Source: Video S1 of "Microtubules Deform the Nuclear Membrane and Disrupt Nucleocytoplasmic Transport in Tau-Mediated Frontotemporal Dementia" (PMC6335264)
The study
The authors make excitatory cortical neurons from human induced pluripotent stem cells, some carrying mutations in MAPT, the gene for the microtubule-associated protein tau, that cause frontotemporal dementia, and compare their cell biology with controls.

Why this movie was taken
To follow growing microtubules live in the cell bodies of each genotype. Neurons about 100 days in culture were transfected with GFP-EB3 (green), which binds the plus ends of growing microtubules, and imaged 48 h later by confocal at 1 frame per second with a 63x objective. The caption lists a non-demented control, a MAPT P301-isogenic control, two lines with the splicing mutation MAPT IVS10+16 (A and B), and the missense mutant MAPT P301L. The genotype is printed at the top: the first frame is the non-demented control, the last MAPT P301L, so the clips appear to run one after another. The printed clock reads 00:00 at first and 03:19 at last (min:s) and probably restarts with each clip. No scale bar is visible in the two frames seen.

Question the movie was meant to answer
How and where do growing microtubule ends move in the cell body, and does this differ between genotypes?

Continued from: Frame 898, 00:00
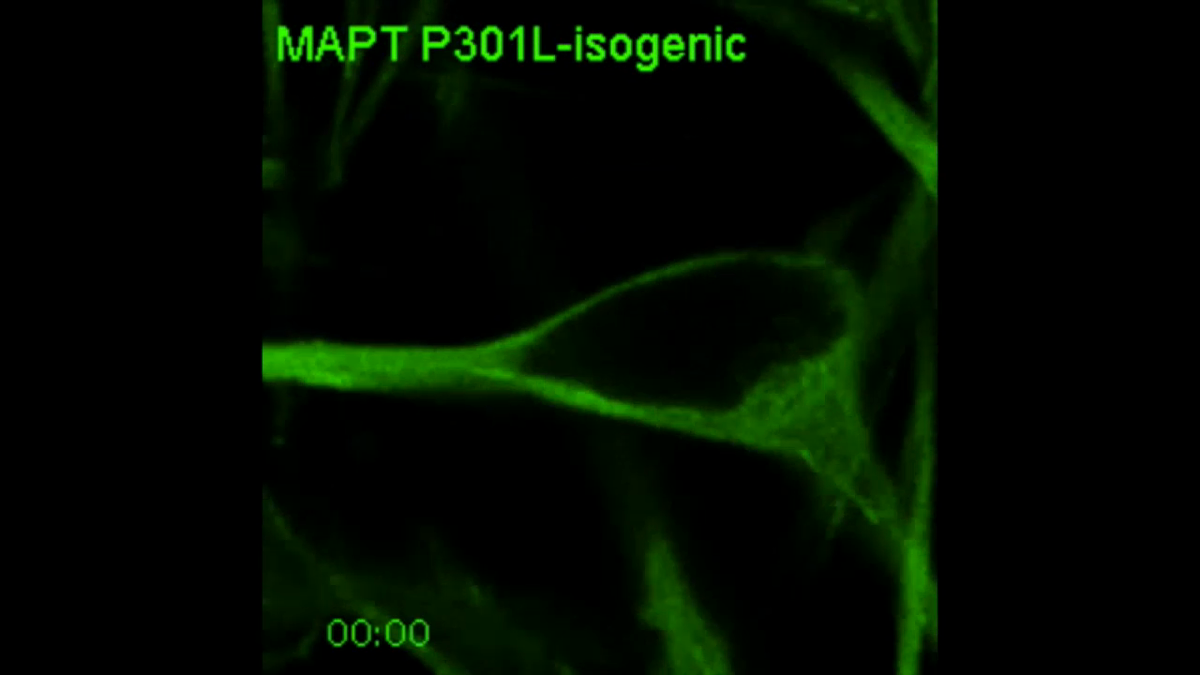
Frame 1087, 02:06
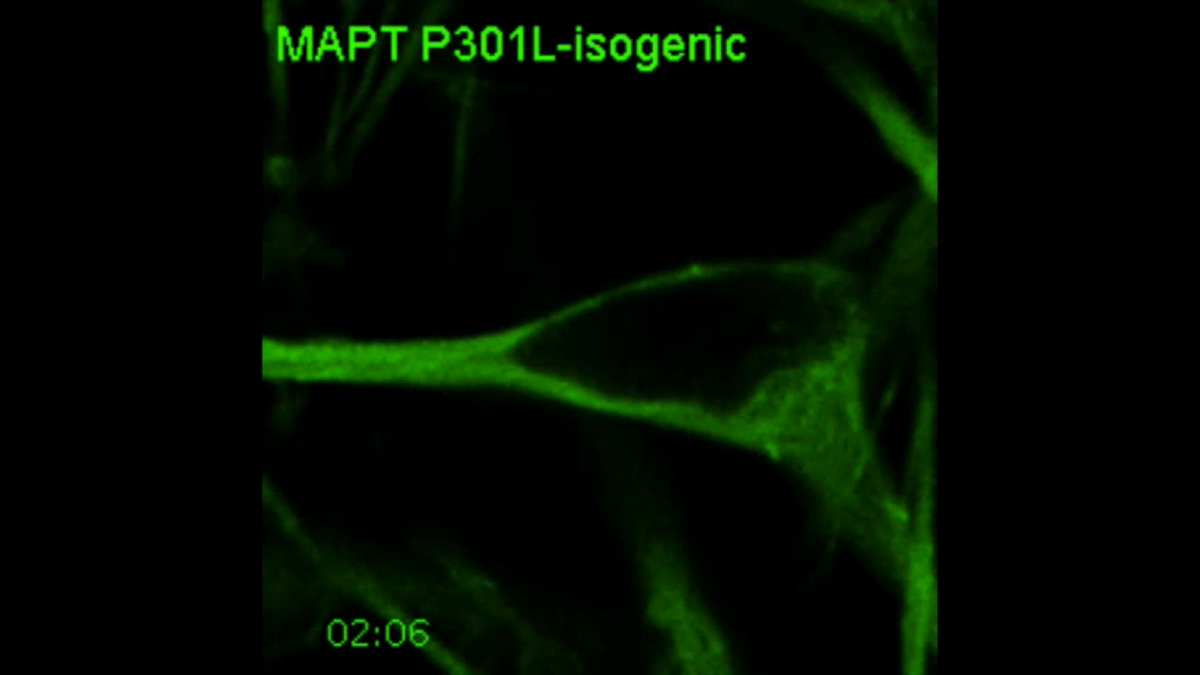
The P301L-isogenic neuron keeps turning over growing microtubule ends in its process, in the wedge and along the nuclear flanks, without visibly driving a deep fold into the nucleus. The candidate spot at the wedge's outer edge is gone by 00:20, as expected of a transient end. Along both the thin rim and the thicker band, the GFP-EB3 ends that can be followed move from the blunt end of the cell past the nucleus to the thick process, and most in the process continue outward, including streaks at its margin around 01:24. In the opposite direction, a bright streak leaves the wedge at about 01:50 and runs into a second process by 02:06. The wedge thus probably supplies microtubules to both ends of the cell, although it shows no compact hub.

Faint, curved EB3-containing wisps fringe the wedge's border with the nucleus from about 00:06 and remain at 02:06. They could be microtubules in shallow envelope wrinkles, but cytoplasm thinly covering a sloping nuclear surface is at least as likely. The wedge itself does not advance. The opposite rim settles inward by nearly a tenth of the nuclear width, mostly between 00:54 and 01:48, probably because the nucleus shifted or focus drifted.

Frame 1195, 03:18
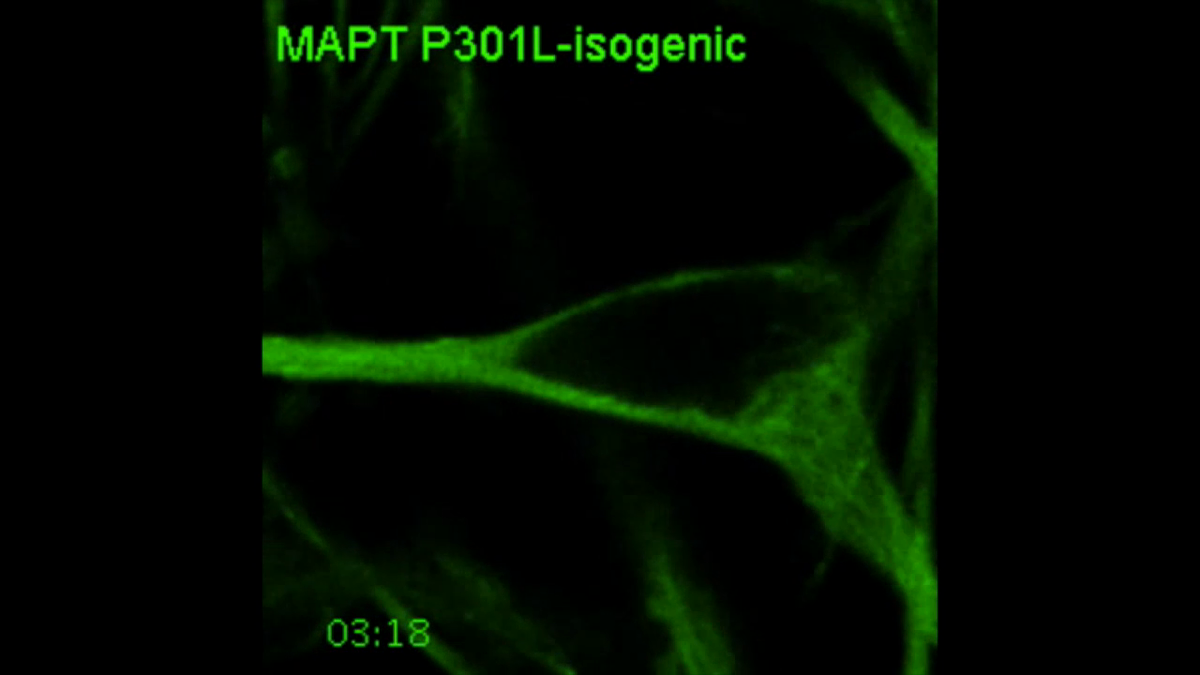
The P301L-isogenic neuron keeps growing microtubules along both flanks of its nucleus toward the thick process, without driving a strand or tongue into it. The rim spot seen at 02:06 scarcely moves and fades by about 02:18, probably a stalled end. Another GFP-EB3 streak then travels along the rim from about 02:20 and reaches the thick process by 03:15, while ends in the opposite band also move toward the process. Growth therefore follows the cytoplasmic routes past the nucleus and stays parallel to the envelope. The faint wisps remain shallow, and the wedge does not press farther into the nucleus.

Some ends seen over the wedge probably belong to another cell. A thin neurite crosses its outer corner, and an EB3 spot moves steadily along that line, from outside the cell onto the wedge, by about 02:24, so the earlier assignment of wedge spots to this neuron is less secure.

By about 02:18 the wedge's outer part looks fuller and tapers toward the second process, where a bright streak appears at 03:06. Cytoplasm may have shifted there, but focus drift is more likely.

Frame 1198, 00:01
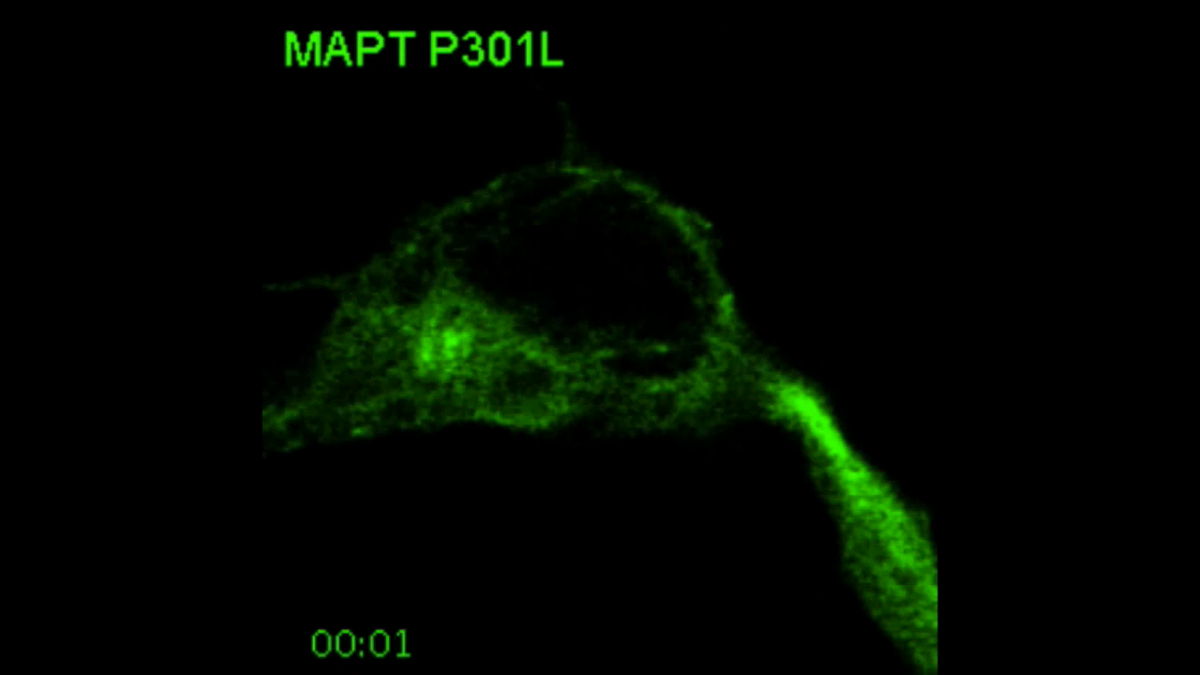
The movie has moved to the P301L neuron, so differences from the isogenic control are between single cells. This neuron's domed, EB3-poor nucleus sits under a thin, spotted cytoplasmic rim, with a broad cytoplasmic mass on one side and a thick, EB3-rich process on the other. GFP-EB3 concentrates in a cluster of bright patches close to the nucleus, probably a centrosome- or Golgi-associated nucleation site like the hub proposed in IVS10+16 line B. Comets leaving it would support that.

Unlike in the isogenic cell, a narrow strand runs from the cytoplasm along the base of the nucleus and partly separates a small EB3-poor pocket, while a fainter strand slants inward from the rim near the dome's top. Both could be microtubules in envelope folds, but the pocket could be an organelle, and cytoplasm over a sloping nucleus could mimic the upper strand. Spots in the rim are candidate growing ends if they prove transient.

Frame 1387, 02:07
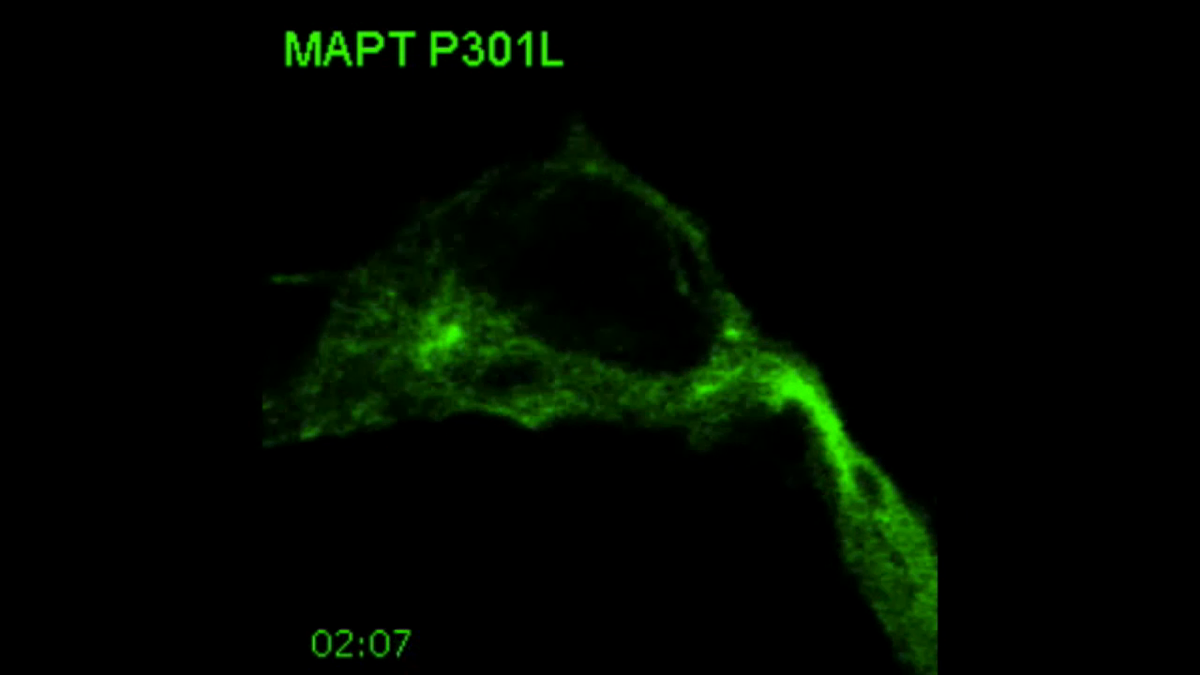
The P301L neuron grows microtubules outward from the hub and over the nucleus, while the strands at its nuclear surface change within two minutes. GFP-EB3 streaks around the hub move away from it, supporting a centrosome- or Golgi-associated nucleation site, and by about 01:40 its patches have drawn into one compact focus. In the rim, ends travel from the hub side over the dome of the nucleus and down to the process, so this thin layer carries microtubules oriented mostly one way. The bright rim spot near the process at 00:33–00:47 is one such end.

The strand along the nuclear base, where EB3 patches also shift toward the process, loses contrast within the first 50 s. Its EB3-poor pocket is then continuous with the nucleus, and only faint flecks remain until about 01:17. The pocket was therefore probably part of the nucleus rather than an organelle. Microtubules may have left a shallow fold that then flattened. However, the upper strand breaks into fragments over the same period, and a second line inside the rim on the process side, visible from about 00:21, dims near 01:15 and is sharp again by 01:37. Structures fading and returning like this make a slow focus shift at least as likely.

In the process, microtubules splay around an EB3-free gap from 01:05, perhaps a vacuole or other organelle.

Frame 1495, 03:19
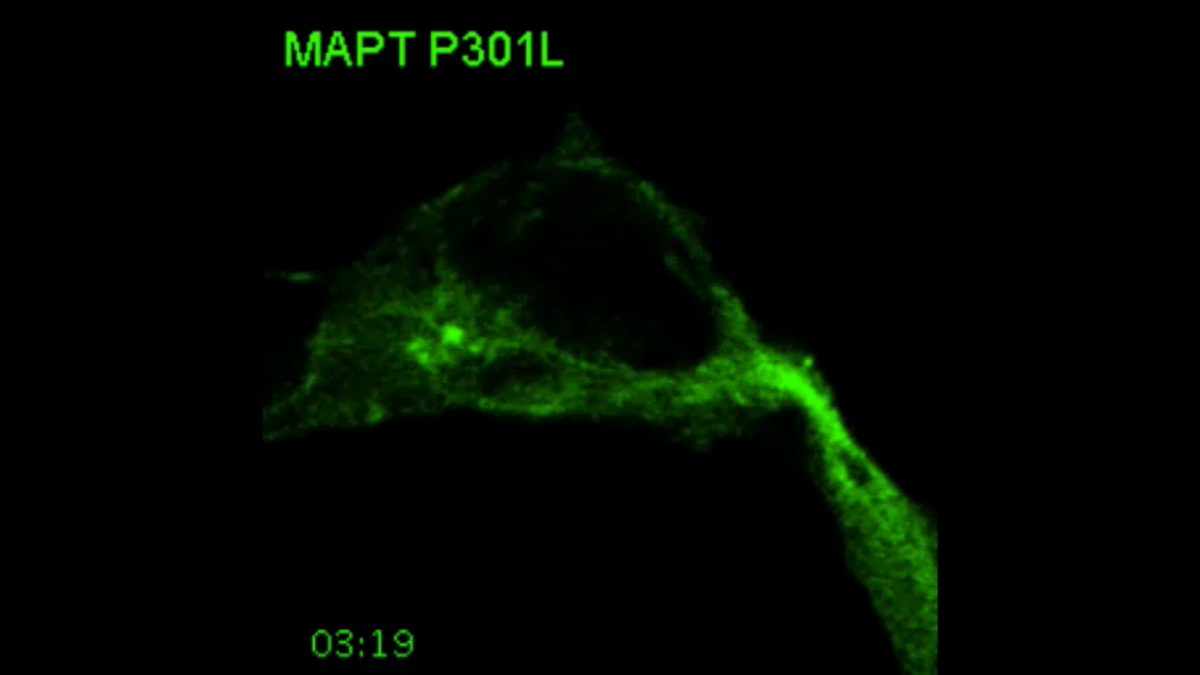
The P301L neuron keeps sending microtubules out from one fixed centre beside its nucleus, and some probably grow against the envelope. The compact GFP-EB3 focus stays put. A spot leaves it at about 02:45 and moves toward the rim by 02:55, when other streaks radiate toward the nucleus, and the arms have rearranged by 03:07. That star pattern with outward movement favours a centrosome over scattered Golgi sites. From 03:05 to 03:17 one streak juts across the nuclear border and holds its place, so it may be a microtubule bundle lying in a small fold or over the nuclear edge.

The inner strand on the process side persists and forms a narrow loop with the rim, so microtubules probably occupy a shallow fold or a second cytoplasmic layer there. The base pocket does not return, and no new deep fold forms. A rim spot at 02:43 and a streak on the opposite side of the dome at 02:55 are both transient, as growing ends should be.

Across these cells, a strand or tongue accompanies the nucleus in the MAPT mutants, whereas the non-demented control has none and the isogenic control only short wisps. One cell per line, in one plane, cannot show that tau mutation causes this or that microtubules made the folds.

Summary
Neurons keep their microtubule array while constantly renewing its growing plus ends, which GFP-EB3 marks. Each clip follows one cell for about 3 min 20 s. In the non-demented control, ends stream past a smooth nucleus on both flanks, almost all from the broad toward the narrowing process; one can be followed from 00:00 to 00:58. The IVS10+16-A neuron sends ends out from its cytoplasmic wedge and keeps a blind-ended strand across its nuclear area; one end enters the strand's base at 00:13–00:19, and spots light its tip at 00:21–00:31 and 00:45–01:05. In IVS10+16-B, ends radiate from a hub into a broad tongue of cytoplasm that partly divides the nucleus, and run along its borders; the tongue persists throughout. In the P301L-isogenic neuron, ends pass both nuclear flanks toward the thick process without a clear deep fold (00:00–03:18). In P301L, ends radiate from a compact focus, probably a centrosome, and run over the nucleus to the process, while a strand at the nuclear base loses contrast within about 50 s. Microtubule ends thus move on within seconds to about a minute, whereas most nuclear shapes last for minutes.

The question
The movie answers where and how the ends move, but not whether genotype matters. In every cell, ends run along the cytoplasm beside the nucleus, mostly parallel to the envelope, covering roughly 1% of a nuclear length per second; without a scale bar this cannot be given in micrometres. Where the source is visible, they move away from it: the wedge in IVS10+16-A, the hub in IVS10+16-B and P301L. In the mutants, some also enter folds or strands at the nuclear surface (IVS10+16-A 00:13–00:19; IVS10+16-B 00:40–01:10 and 01:32–01:50; P301L base strand, probably, before 00:50). The non-demented control shows no fold, and the isogenic control only short, shallow wisps. In other work, MAPT-mutant neurons had more nuclear lamina invaginations than controls (PMC13426208), but one cell per line, in one plane, cannot establish that here. No deep fold was clearly seen forming; the pocket that separates in IVS10+16-A from about 02:15 could be a focus change. Microtubules pushing on the nucleus therefore remains an inference.

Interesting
1. Microtubules grow outward from a hub in both P301L and IVS10+16-B. Centrosomal nucleation usually declines as neurons mature (PMC4947180), so these cells may retain or regain it. Confident about outward growth; only moderately that the P301L focus is a centrosome, less for B. A hub could also lie outside the plane in the other cells. Test: co-label pericentrin, γ-tubulin and a Golgi marker, then follow regrowth after nocodazole washout in all lines.

2. Microtubule ends reaching the IVS10+16-B fold glide along its borders, toward the tip on one side and away from it on the other, while the fold does not deepen. An established fold may guide growth more than growth shapes the fold. Moderate confidence in the paths, low in the interpretation. Test: image EB3 with a nuclear-envelope marker in 3D, then depolymerise microtubules and see whether the fold collapses.

3. EB3 lights the same strand tip twice in IVS10+16-A, yet no end was seen travelling along the outer strand to it. Ends may arrive from another plane or stall at a dead end. Low confidence that the strand is a fold, since an overlying neurite is possible. Test: fast 3D imaging of comets with an envelope marker.

